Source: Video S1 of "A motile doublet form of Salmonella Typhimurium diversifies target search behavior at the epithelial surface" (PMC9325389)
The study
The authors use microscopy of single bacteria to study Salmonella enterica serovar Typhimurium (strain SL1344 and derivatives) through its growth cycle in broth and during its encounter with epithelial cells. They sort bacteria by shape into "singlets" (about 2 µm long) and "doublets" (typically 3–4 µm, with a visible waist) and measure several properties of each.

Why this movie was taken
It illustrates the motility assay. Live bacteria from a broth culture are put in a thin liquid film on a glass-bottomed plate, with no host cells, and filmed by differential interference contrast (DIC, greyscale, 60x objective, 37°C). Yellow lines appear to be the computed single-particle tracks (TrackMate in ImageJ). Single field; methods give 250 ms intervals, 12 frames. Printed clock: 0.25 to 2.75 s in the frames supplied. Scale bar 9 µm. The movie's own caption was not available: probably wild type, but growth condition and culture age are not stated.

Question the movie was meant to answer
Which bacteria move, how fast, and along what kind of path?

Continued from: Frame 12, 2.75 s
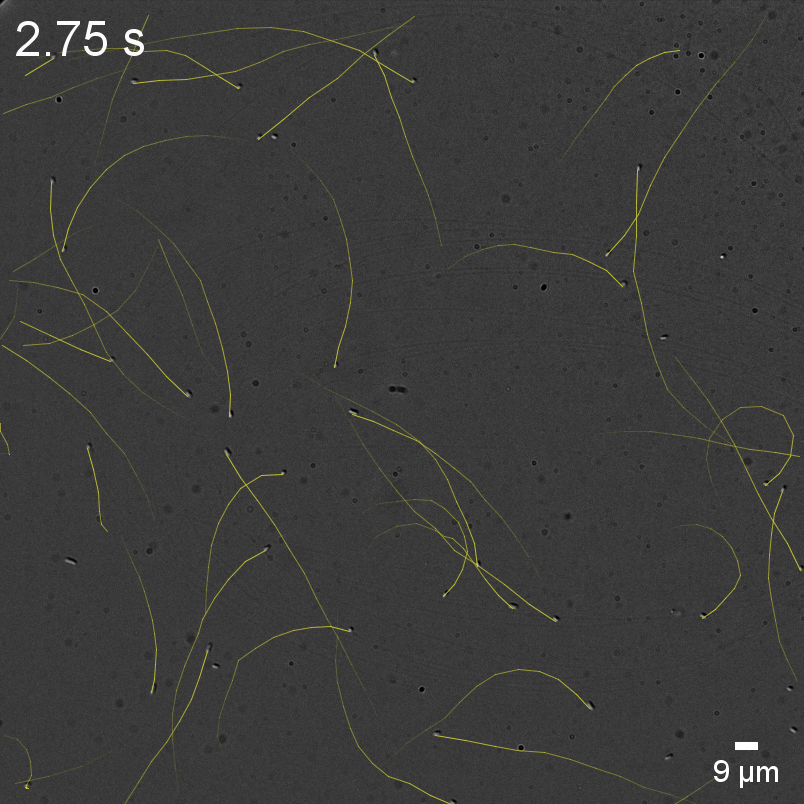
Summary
Salmonella swims by rotating helical flagella; in other work, counterclockwise rotation bundles them for a run and brief clockwise switching causes a tumble. Flagella are invisible here, so displacement stands in for their activity. By 0.25–0.50 s about thirty bacteria were swimming in many directions, which argues against bulk flow, and most covered 7–13 µm per interval until 2.75 s. From 0.50–1.00 s their paths bent progressively, mostly clockwise in this view. The clearest arc, in the right-hand crossing group, turned about 130° by 1.75 s and 210° by 2.25 s while still covering about 8–9 µm per step. Swimming close to a surface with intact bundles probably explains this. Departures were few: a long rod at the left edge was held by one pole for about a second and came free at 1.50 s, one of two paired swimmers slowed and then recovered, and a lower-left cell stopped by 1.75 s. Three attached rods turned in place. Bacteria that seemed to start up had entered the field, come into focus or been missed by the linking, some while crossing another cell. The dark pair-like object at the centre is probably debris: it spans about 7 µm and lacks the relief of the cells.

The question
The movie answers it partly. Most visible bacteria swim. The median speed is about 37 µm/s (middle half about 32–42 µm/s), with a few steady slow cells near 20–25 µm/s, assuming the scale bar and clock are right. Salmonella swimming along glass has been measured at about 30 µm/s (PMC3406100). Paths are mainly smooth runs, often curved; single-step turns above about 33° are rare (1.50, 2.00 and 2.25 s) and come without much loss of speed. Swimmers include bodies of about 2–3 µm and some of about 3.5–4 µm, the latter moving at about 24–44 µm/s, so doublet-length cells can swim. It does not give a motile fraction, because untracked cells may be non-flagellated, stuck, overlapping or out of focus. It cannot formally compare singlets with doublets because waists are not resolved, nor resolve tumbles of about 0.1 s or recover movement in depth. One field with unstated culture age also limits any generalisation.

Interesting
First, curvature is biased: among paths that turned by more than 25° in total, clockwise ones outnumber counterclockwise ones by roughly four to one (22 to 5), and by about eight to one above 45°. I am fairly sure of the bias, less so of its cause. Salmonella follows "right-handed" curved tracks on glass (PMC3406100), and E. coli circles clockwise near a solid wall but counterclockwise near a liquid-air interface (PMC4438609); which surface these cells were near and the viewing side are not stated here. Tracking at several measured heights should show curvature fading in bulk liquid.

Second, tumble-like turns are rare over nearly 100 cell-seconds of tracks, whereas E. coli near a still wall tumbles about 0.5 times per second, already less than in bulk (PMC5082759). Surface suppression of tumbling or low phosphorylated CheY could explain this, and tumbles with small turns would be missed at 0.25 s. I am moderately sure; faster imaging with labelled flagella, alongside cheY and cheZ mutants, would test it.

Third, some rods turn without travelling. The long left-hand rod turned clockwise in ten of eleven intervals from 0.00 to 2.75 s, the remaining one being ambiguous, and a second rod turned nearly 190° clockwise. One-way turning is hard to get from jostling, so attachment by a flagellum with an active motor is likely and "non-motile" cells may still be powered. I am fairly confident for the left-hand rod, less so for the others. Fast imaging would settle the direction, with motAB (paralysed) mutants as a control.

